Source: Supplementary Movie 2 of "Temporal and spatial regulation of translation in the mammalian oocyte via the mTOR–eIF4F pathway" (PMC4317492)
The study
The authors study how stored messenger RNAs are distributed and translated in mouse oocytes during meiosis. Fully grown oocytes are held in prophase by the drug IBMX; washing it out lets meiosis resume.

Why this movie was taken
It is a live-cell check of RNA staining done on fixed oocytes. A CD1 mouse oocyte at the germinal vesicle stage was microinjected with a molecular beacon (MB, red), a probe designed to hybridize to the poly(A) stretch of endogenous RNA, and with RNA encoding H2B:GFP (green, marks chromatin). No inhibitor treatment is mentioned for this movie. Four panels, left to right, appear to be: green, red, green and red merged, transmitted light; the panels are not labelled. The caption describes a confocal projection through the nucleus (Z = 10 µm), one time point per minute for 3 h; the printed clock in this file runs from 0 to 145 min. The caption gives a 20 µm scale bar, but none is visible in the first and last frames.

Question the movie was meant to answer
Where is poly(A) RNA located in a live oocyte around the resumption of meiosis, and does its distribution change over time?

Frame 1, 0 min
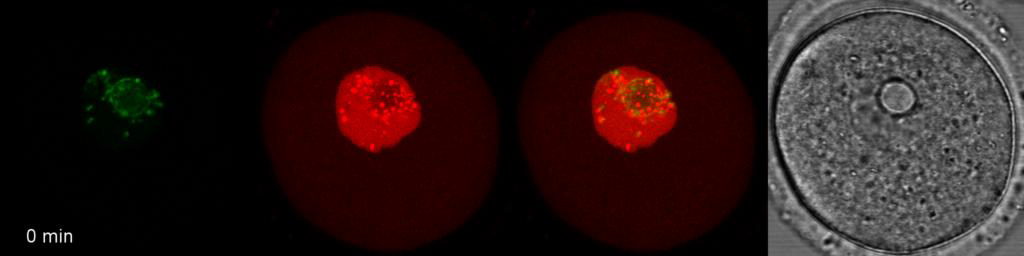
This fully grown mouse oocyte is still in prophase I arrest, with its germinal vesicle (the large nucleus) intact. The beacon signal fills the nucleus and stops sharply at its edge, with only a faint, even signal in the cytoplasm, and transmitted light shows a single round nucleolus. H2B:GFP marks a chromatin ring around that nucleolus plus scattered clumps, resembling the surrounded-nucleolus configuration. In other work, such oocytes are largely transcriptionally silent and competent to resume meiosis, so they rely on stored mRNA.

The arrest is normally held by high cAMP, which keeps CDK1 inactive; IBMX sustains it by blocking cAMP breakdown. When cAMP falls, CDK1–cyclin B activates, the chromosomes condense and the nuclear envelope breaks down, mixing nuclear and cytoplasmic contents. The movie asks where poly(A) RNA sits before and during that transition.

For now the beacon is spread through the nucleoplasm, weak over the nucleolus, and concentrated in foci, many near chromatin around the nucleolus. These foci could be nuclear speckles or RNA retained near chromatin. Injected oligonucleotides can also accumulate in nuclei without finding a target, and beacon brightness need not scale with RNA amount, so the nuclear enrichment alone does not prove that most poly(A) RNA is there.

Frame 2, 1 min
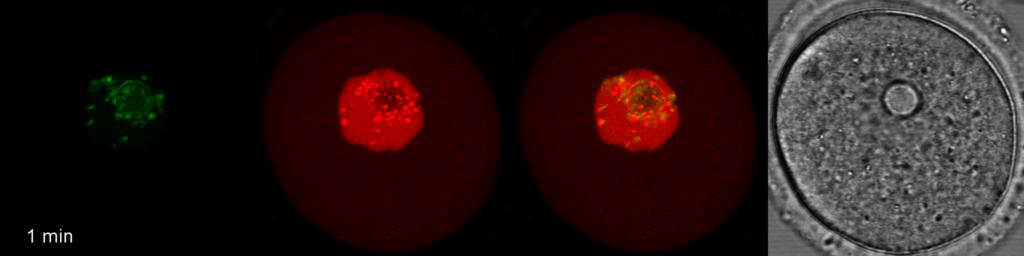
The germinal vesicle is still intact and meiosis has not visibly resumed, but the nucleus is being jostled. Within a minute its outline changes: a shallow dent appears on one side and the bulge at the far pole from the nucleolus flattens. Nucleolus, H2B-marked chromatin and beacon signal all shift slightly the same way while the cell edge stays put, by roughly a micrometre if the oocyte is of usual size.

In other work on mouse oocytes, cytoplasmic actin and vesicle movements, along with microtubules, push on the nucleus and make its envelope fluctuate; that is probably the cause here, and one interval cannot show whether it precedes breakdown.

The beacon boundary remains sharp, so the envelope still separates the two compartments. Most foci keep their arrangement around the nucleolus, suggesting that they are tethered or move slowly, while a bright one at the far nuclear edge is no longer distinct, having moved, left the imaged depth or dispersed.

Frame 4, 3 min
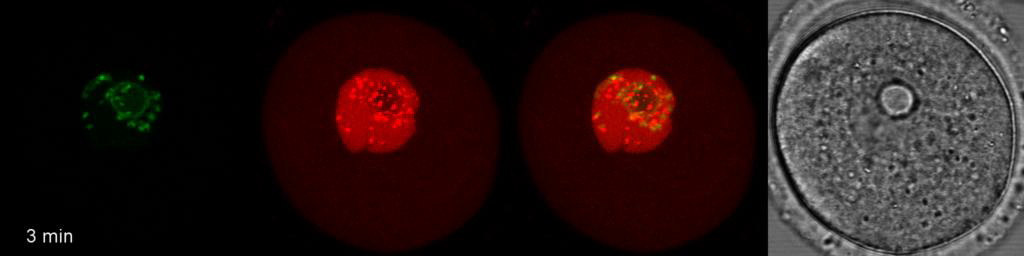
The germinal vesicle is still intact but keeps being deformed, and one deformation now lasts longer than the passing dents. At the pole away from the nucleolus, the shallow irregularity seen at 1 min becomes a notch and then deepens, setting off a small lobe of nucleoplasm by 3 min. Cytoskeletal forces pressing on a soft envelope probably cause this. A microtubule-rich infolding, as described before breakdown in other oocytes, is possible but cannot be told apart here.

The nucleus and nucleolus also shift together by roughly 1–2 µm within a stationary cell. H2B-marked clumps at the nuclear edge fade or reappear while beacon foci around the nucleolus change arrangement, some now overlying it. The nucleus has probably tilted or rolled through the imaged slab, so the earlier suggestion that most foci are tethered or slow is weaker.

The beacon remains confined, with no visible rise in the cytoplasm, so this gives no evidence of RNA release or chromosome condensation.

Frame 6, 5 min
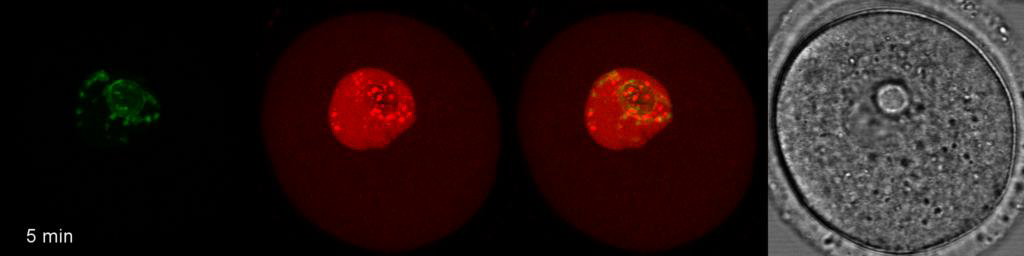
The germinal vesicle is still being pushed about rather than coming apart. The notch at the pole away from the nucleolus becomes shallow at 4 min and is nearly gone by 5 min, while a new flattened face forms on the neighbouring side, leaving a blunt corner with H2B-marked clumps. An envelope that recovers and is then indented elsewhere fits shifting cytoskeletal forces on a soft nucleus. The 3 min notch was therefore transient after all, which weakens the idea of a microtubule-rich infolding leading to breakdown.

The nucleus also drifts further the same way, by roughly 1–2 µm, carrying the nucleolus and its chromatin ring. The few beacon foci near the former notch become thin streaks and then fade, while those over and around the nucleolus persist. The faded foci probably moved out of the slab as the nucleus rolled, though dispersal is possible.

The beacon stays sharply confined and chromatin shows no clear condensation, so meiotic resumption is not yet evident.

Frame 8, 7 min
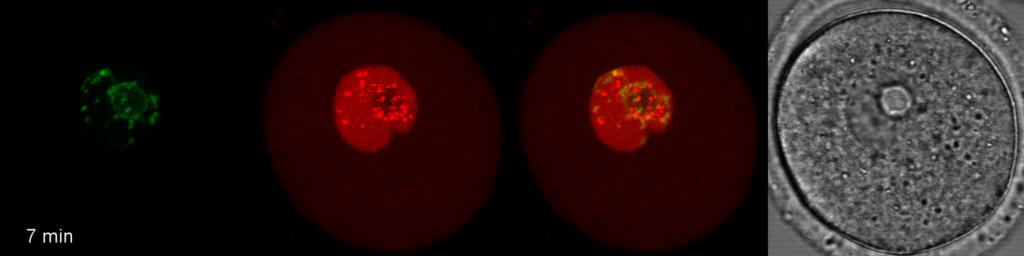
The germinal vesicle is being indented again, more deeply than before, yet it remains a closed compartment. The flattened face seen at 5 min becomes a sharp notch at 6 min and a wider cleft a few micrometres deep by 7 min, separating a small lobe beside the nucleolus from the main nucleoplasm. The cleft excludes the beacon, so cytoplasm has probably pushed the envelope inward rather than broken through it. Its growth over two intervals reopens the possibility of a microtubule-rich infolding, though the earlier notch reversed and this one may too.

The diffuse nuclear beacon is meanwhile fading: its excess over the cytoplasm falls by about a fifth in these 2 min and is now roughly a third below its starting value. The cytoplasm stays within about 2% of its starting level, so bleaching or a change in nuclear depth could explain this; a slow early leak is possible, since envelope permeability is reported to rise well before visible breakdown (PMC11503394).

H2B-marked chromatin now reaches from the nucleolar surface toward the cleft and looks lumpier than the smooth ring at 5 min. Early condensation or tilting could each do this; the nucleolus itself still looks intact, about 9 µm across.

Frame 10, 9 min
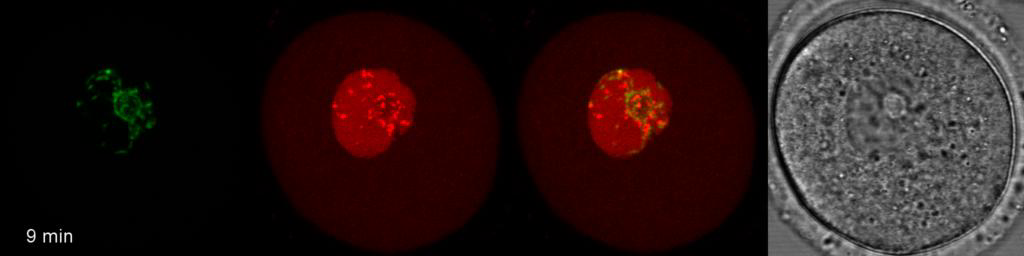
The oocyte now shows its first good sign of leaving prophase: the nucleolus is coming apart inside a still closed germinal vesicle. Within 2 min its width in transmitted light falls from about 9 to 7.5 µm and its contrast by about a third, and the H2B-marked ring around it tightens with it. Cytoplasmic granules turn over no faster than in earlier minutes, so a sudden change of level is unlikely; real nucleolar disassembly is the likelier cause, although some tilting may add to it.

The deep cleft that formed at 6–7 min is still open, so it has already outlasted the moment when the 3 min notch began to relax. A second, smaller dent appears on the opposite side of the nucleolus, and the far pole extends by about a micrometre. Cytoskeletal pressure probably still acts on a soft envelope from several sides; sustained microtubule-driven infolding remains possible but untested.

H2B-marked chromatin runs from the nucleolar surface along the main-lobe side of the cleft, with beacon foci beside it. This chromatin may be attached to the envelope and drawn in with it. The diffuse beacon remains sharply bounded, and the cytoplasm is only about 3% brighter than at 7 min, too little to prove release.

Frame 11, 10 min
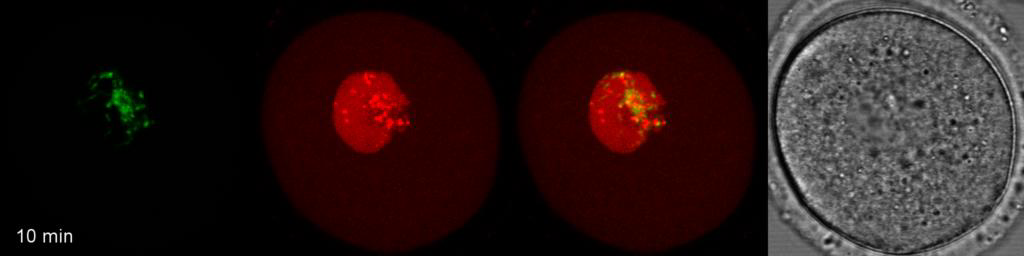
The nucleolus has now almost disappeared and the chromatin that surrounded it has collapsed inward. In transmitted light only a small bright remnant is left where a 7.5 µm body stood a minute ago, and H2B-marked chromatin changes from a ring into a compact patch on the same spot. In other time-lapse work on oocytes with this chromatin layout, the ring is likewise replaced abruptly by denser chromatin at the nucleolar site around envelope breakdown (PMC4016838). The loss follows shrinkage over the previous 2 min, and cytoplasmic granules show no sudden change of level, so disassembly explains it better than the slab moving off the nucleolus.

The germinal vesicle still looks closed but its profile shrinks from about 27 to 25 µm in mean diameter. The diffuse beacon becomes about 12% brighter rather than dimmer, which a thinner or grazing slice would not produce; loss of nuclear volume, concentrating the contents, is more likely. Nuclear shrinkage before breakdown is known in such oocytes (PMC4016838), though rolling may contribute here.

Beacon foci that lay over and around the nucleolus now cluster with the chromatin patch, supporting an association with chromatin there. The lobe beside the cleft loses diffuse beacon but keeps bright foci; a local leak or a thinner slice of lobe could do this.

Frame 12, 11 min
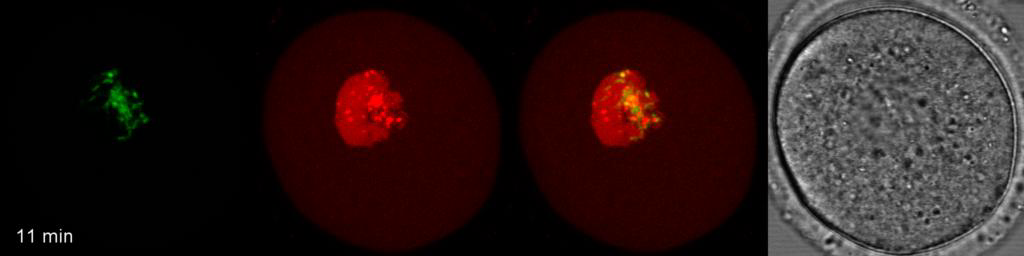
A large beacon focus, about 4 µm across, now appears within the collapsed chromatin, where the nucleolus stood. Several smaller foci occupied this spot a minute ago, so they have probably run together once the nucleolus no longer kept them apart; a body entering the slab is possible. In other mouse oocytes, nuclear speckle droplets collide and fuse when cytoplasmic forces shake the nucleus (PMC9424315), and a fused RNA-rich body would look like this, as would aggregated probe.

The germinal vesicle keeps shrinking but still holds its contents behind a sharp boundary. Its profile falls from about 25 to 22 µm, mainly as the chromatin-poor end loses roughly 2 µm and flattens. The nucleoplasm brightens slightly again, so a smaller nucleus with more concentrated contents remains likelier than a thinner slice. The cytoplasm has risen by about 8% since the start, most of it since 8 min, so some beacon is probably already escaping.

H2B-marked chromatin draws into a narrower band, as expected if it condenses after losing its nucleolar support, though viewing angle may add to this. A pair of beacon foci persists in nucleoplasm with little H2B, moving by about a micrometre, so not every focus is chromatin-associated.

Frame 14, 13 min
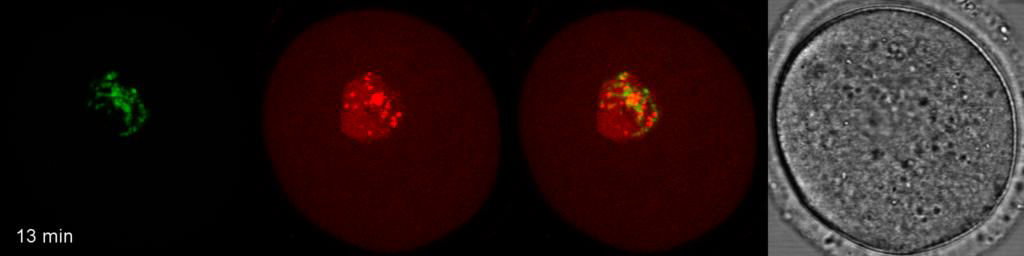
The germinal vesicle's envelope is now probably leaking. In the chromatin-poor nucleoplasm, the diffuse beacon's excess over the cytoplasm falls by more than a third from 11 to 13 min, while the cytoplasm keeps rising and is now about a tenth brighter than at the start. Unbound beacon and mobile RNA would escape through a leaky envelope in just this way, leaving retained assemblies behind. The large focus within the chromatin hardly moves and smaller foci stand out more, so their material is held by something other than the envelope.

The boundary of the chromatin-poor part is still crisp, so the barrier has weakened rather than vanished. The profile shrinks by a further 1–2 µm, and a thinner part of the nucleus in the slab could lower the nuclear signal as well, but it would not brighten the cytoplasm.

H2B-marked chromatin opens from a narrow band into clumps and a curved strand near the nuclear edge. With the nucleolus gone, condensing chromosomes separating from their former shell would look like this, though tilting remains possible. Some foci still lie away from chromatin.

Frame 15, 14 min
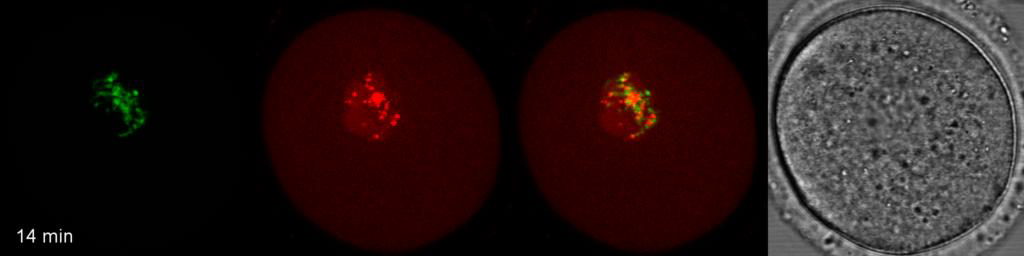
The germinal vesicle's envelope has now failed as a barrier, so the oocyte is at germinal vesicle breakdown. Within a minute the remaining diffuse beacon loses about 40% of its excess over the cytoplasm, falling close to cytoplasmic level around the chromatin. A faint, soft-edged patch remains in the chromatin-poor part, where the boundary was crisp at 13 min. Further rolling explains this poorly, because the main foci and H2B-marked clumps stay within about a micrometre of their places and the former nuclear area shrinks only slightly.

Mobile RNA and unbound beacon would both escape this way. The escaping pool is detectable: the cytoplasm is now about 12% brighter than at the start, a small change because it is diluted into more than twenty times the nuclear volume. The large focus within the chromatin and those along its outer strand persist, so their material is probably held in assemblies or on chromatin rather than by the envelope. The small foci in the side lobe weaken.

The chromatin looks more sharply clumped, consistent with ongoing condensation, but individual chromosomes are not resolved.

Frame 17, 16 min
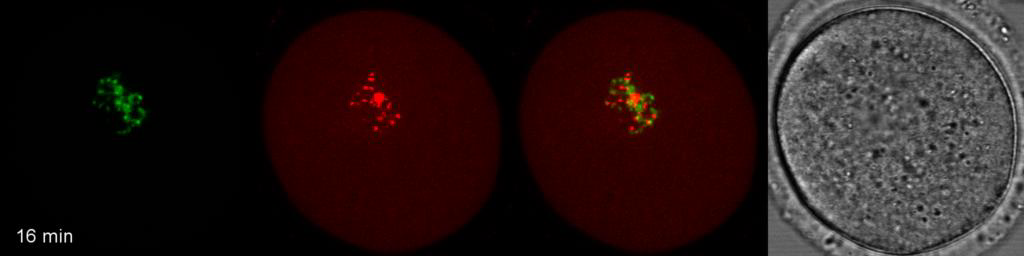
The oocyte has now completed germinal vesicle breakdown as a loss of compartment. The last pocket of diffuse beacon, in the chromatin-poor part, keeps about 15% of its initial excess at 15 min and is barely above the cytoplasm by 16 min. The soluble pool thus emptied roughly tenfold in the 5 min since 11 min, and the cytoplasm has gained about 13%, close to what mixing a nucleus of this size into the whole oocyte should give. Diffusion through a failed envelope accounts for both; rolling out of the slab would not brighten the cytoplasm, and the H2B-marked chromatin and the largest focus stay nearly in place.

The surviving foci lie within and between the chromatin clumps, some overlapping them and others alongside. One at the former nuclear edge appears about 3 µm closer to the chromatin at 15 min and stays there, perhaps drawn in once the envelope no longer held it. Retained RNA assemblies would behave this way, but so would aggregated probe.

The chromatin forms more distinct, bead-like clumps, supporting ongoing condensation, though individual chromosomes are still unresolved.

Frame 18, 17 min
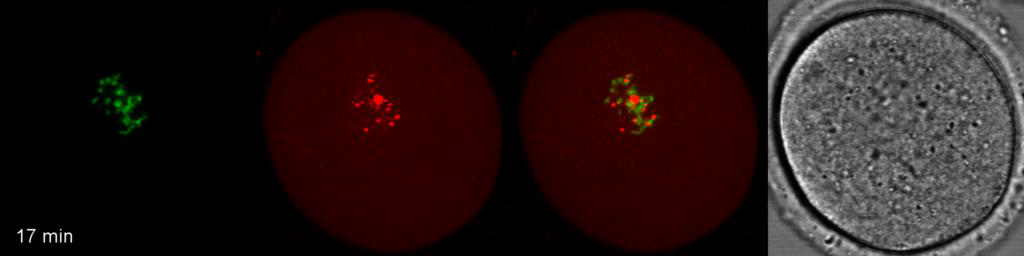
With the germinal vesicle gone, its former contents now sit exposed in the cytoplasm, and the beacon foci differ in how firmly they are held. The largest focus stays embedded among the H2B-marked clumps, and those along one side of the chromatin barely move. A small one that bordered the chromatin at 16 min is missing from that spot, and one now lies roughly 3–4 µm away, clear of the chromatin. It has probably drifted or been carried by cytoplasmic movement, though cytoplasmic granules also change focus, so a different focus could have entered the slab. Either way, not all foci stay bound to chromatin, which weakens the 16 min suggestion of a general drawing-in.

The chromatin forms slightly longer, joined strands where beads were distinct a minute ago. Condensing bivalents could look like this, but so could a small shift in level. No diffuse nuclear pool returns, supporting irreversible breakdown.

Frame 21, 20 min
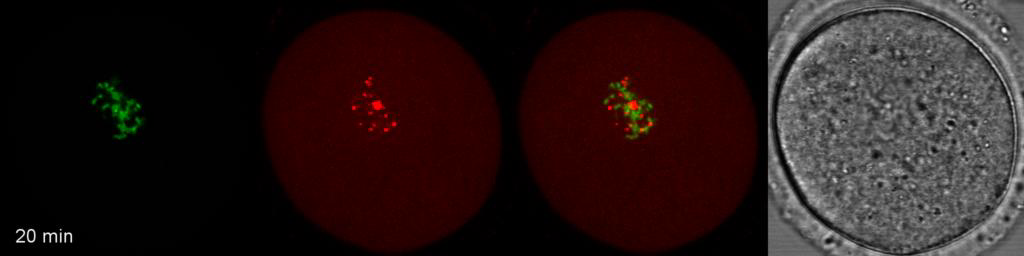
With the envelope gone, the H2B-marked chromatin and surviving beacon foci move as a loosely coherent group. The chromatin, the large embedded focus and the foci along its flank drift together by about 2 µm over 3 min, roughly toward the oocyte centre, while the cell edge stays put. This fits assemblies attached to chromatin or held in a shared meshwork. Cytoplasmic flow or early microtubule forces could move the group, but neither is labelled.

The detached focus holds its place at 18 min, then a focus in its position approaches the cluster by a few micrometres at 19–20 min. If it is the same one, its separation was temporary, making the 17 min argument against drawing-in less secure. Other small foci rearrange or fade, and granule focus still changes.

The chromatin remains clumps and short strands, without clear further condensation. The cytoplasmic beacon stays even, with no visible secondary sites of accumulation.

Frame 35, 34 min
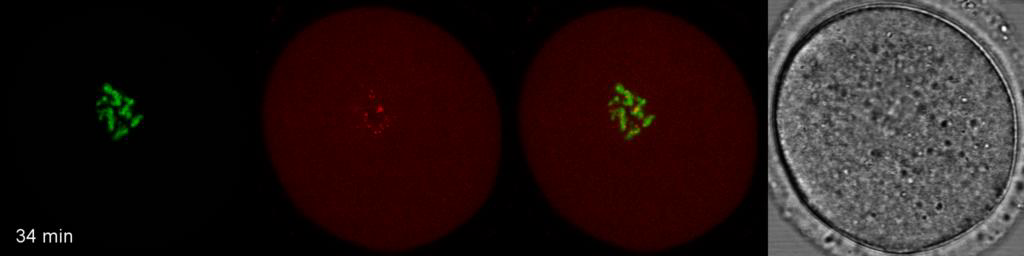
The oocyte is now dismantling the beacon assemblies that outlasted the envelope, while its chromatin condenses. The large embedded focus shrinks from about 3 µm across at 20 min to roughly 2 µm by 24 min and is blurred at 26–27 min; a small focus then shows at its place at 28 min and again, brighter and dimmer by turns, to 34 min, probably its remnant moving in and out of focus. The smaller foci fade more gradually, and by 34 min the rest are weak. Bleaching explains the loss poorly, because the cytoplasmic beacon stays about as bright and the H2B signal becomes modestly stronger and sharper.

In somatic cells, nuclear speckles dissolve during mitosis (PMC11982682), and kinases are thought to drive this; something similar is probably happening here. Beacon unbinding or poly(A) shortening could also dim the foci, so RNA loss is not shown. Retention on chromatin or in assemblies, inferred earlier, was therefore mostly temporary.

H2B-marked clumps and strands become thicker, separate rods a few micrometres long, probably condensing bivalents, though continued H2B:GFP synthesis may add brightness. The group stays roughly in place, so the earlier drift did not continue.

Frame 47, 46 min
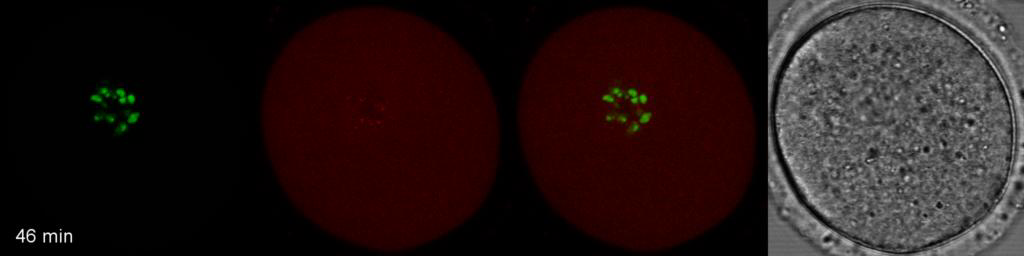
The oocyte is probably in early prometaphase I, with bivalents shortening and being sorted around a central space. H2B-marked rods at 34–36 min become shorter, more separate bodies by 38–40 min, and by 44–46 min about ten lie in an open ring roughly 18 by 14 µm. The group has not spread overall, so chromosomes have mainly left its middle. In other mouse oocytes, microtubules assembling after breakdown form a spherical spindle on whose surface the bivalents move (PMC12457643); that probably happens here, though tubulin is unlabelled. Rods turning end-on, or the slab crossing a hollow shell, could contribute, since one chromosome fades around 38–40 min and returns.

Beacon foci have become few rather than absent. The one at the former large focus's place brightens at 35–43 min and sits among the chromosomes, and a second is clear on the other side of the ring from 41 min, about 7 µm away; both are only traces at 46 min. Their flicker suggests movement through the slab, but regrouping of residual assemblies is possible. The cytoplasmic beacon stays even, giving no sign of a new accumulation site.

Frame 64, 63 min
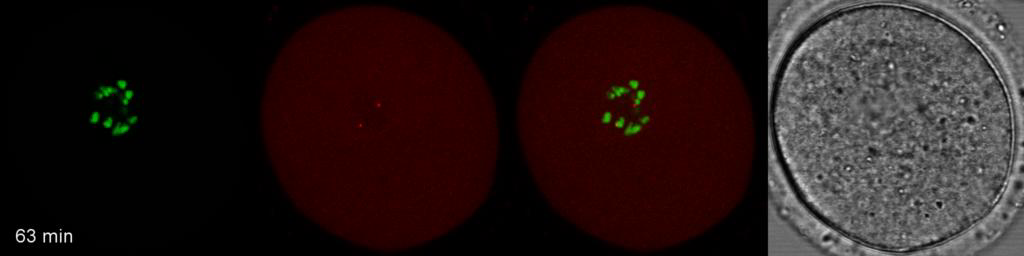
The oocyte is still in prometaphase I, with chromosomes held around a central space rather than gathered into a metaphase plate. H2B-marked bodies shift by a few micrometres, pair up in places and fade or return as they cross the slab, and the ring spreads by 1–2 µm to about 19 by 15 µm. A smoother, granule-poor area appears near its centre in transmitted light, and the beacon there falls to about 8% below the surrounding cytoplasm, from no difference at 46 min. A growing microtubule mass that excludes cytoplasmic material probably fills this space, although tubulin is unlabelled and granule focus varies.

Residual beacon material is now concentrated in two compact foci along the inner side of the ring. One stays at the same place throughout, faint at 46–49 and 58–60 min and bright in between; the second is faint or intermittent until 60 min and then clear, and at 63 min they lie about 9 µm apart. The traces at 46 min were therefore not the end of the foci. Lasting RNA assemblies or aggregated probe could explain them; association with microtubule-organizing centres is only a guess. The surrounding cytoplasmic beacon stays even.

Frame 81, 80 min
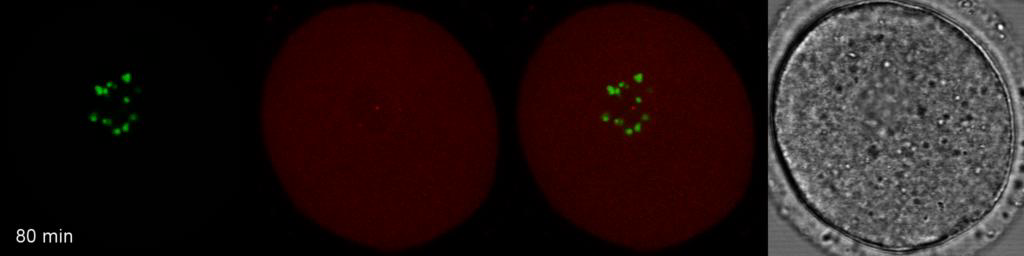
The oocyte remains in prometaphase I, with its bivalents still spread around the central space and no metaphase plate forming. The H2B-marked bodies become smaller and better separated, and the ring lengthens by about 2 µm while thinning on one side. Continued compaction and outward pushing by a growing microtubule mass probably cause this. Some chromosomes may also be turning or leaving the slab; several cytoplasmic granules keep their places, so a large shift of the whole cell is unlikely.

The two beacon foci persist together to 79 min, closing from about 9 to 7.5 µm apart by 77 min and separating again to about 8.5 µm, so they wander rather than converge. At 80 min only one is clear, inside the ring and away from most chromatin. The other could have dispersed or left the slab; fusion was not seen. Their long persistence points to compact, slow-moving bodies, though whether they hold RNA or aggregated probe is unknown.

The ring's interior stays slightly beacon-poor, as expected if the presumed spindle excludes cytoplasmic material. Elsewhere the beacon stays even, so poly(A) RNA shows no visible relocation toward the chromosomes.

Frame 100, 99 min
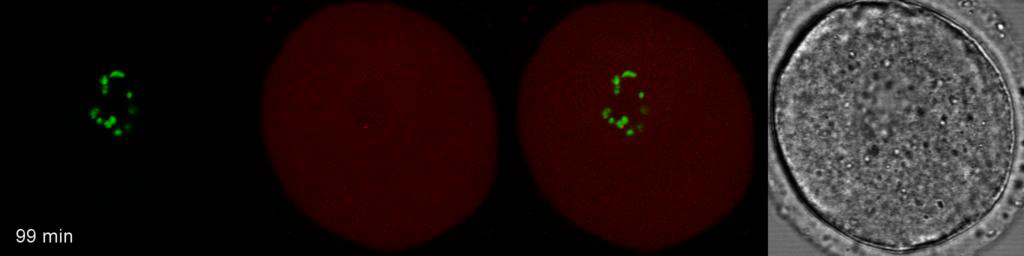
The oocyte remains in prometaphase I, with its bivalents still arranged around the central space and no metaphase plate forming. Some now look extended along the rim: one compact body becomes a curved rod nearly 5 µm long by 96–99 min, beside a row of bodies, while others form a chain on the opposite side. Microtubule forces on kinetochores or arms probably stretch or turn them, but neighbouring bivalents could merge in projection. Chromosomes on the remaining flank brighten and fade, probably crossing the slab. The ring stays about 22 µm long, so it gives no sign of further spindle growth in this interval.

The beacon focus inside the ring weakens but is detectable to 85 min, and the second is faintly present at 83 and 85 min; none is visible from 86 to 97 min, and one reappears near the second site at 98–99 min. The 80 min reading of one surviving focus was therefore probably too simple: slow bodies likely leave and re-enter the slab, though dispersal and regrouping are possible. The ring interior stays slightly beacon-poor and the cytoplasm even, so poly(A) RNA shows no visible recruitment to the presumed spindle.

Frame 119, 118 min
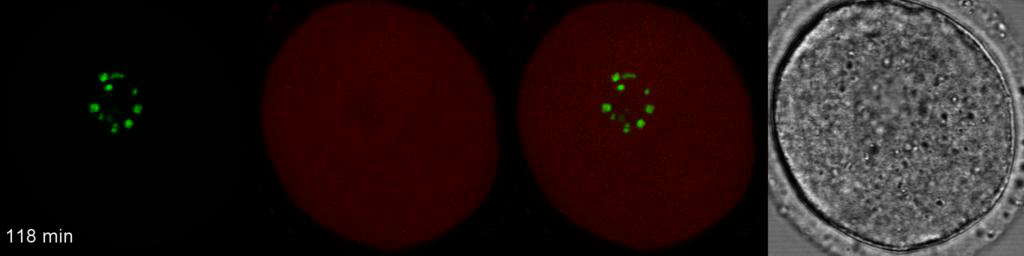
The oocyte stays in prometaphase I, about 100 min after breakdown, with bivalents redistributing around the central space and no metaphase plate forming. The H2B-marked ring becomes rounder, widening by about 2 µm and shortening slightly. In other mouse oocytes, chromosomes congress along a spherical spindle into a prometaphase belt (PMC12457643); this could be that belt seen partly end-on, or a slice through a spherical shell.

Bivalents on the previously weak flank brighten, while the opposite row thins as its closest pair fades after 108 min. Tilting of the whole group probably contributes, alongside individual chromosome movements. The curved rod keeps its shape to 112 min before dimming, favouring one extended bivalent over a chance overlap.

The beacon focus that reappeared at 98 min persists for most of this interval, strongest at 102–115 min, shifts by about 2 µm toward the ring's interior and is lost from 117 min. Such persistence fits one compact, slow body that then disperses or leaves the slab. The cytoplasmic beacon stays even, with no recruitment to chromosomes.

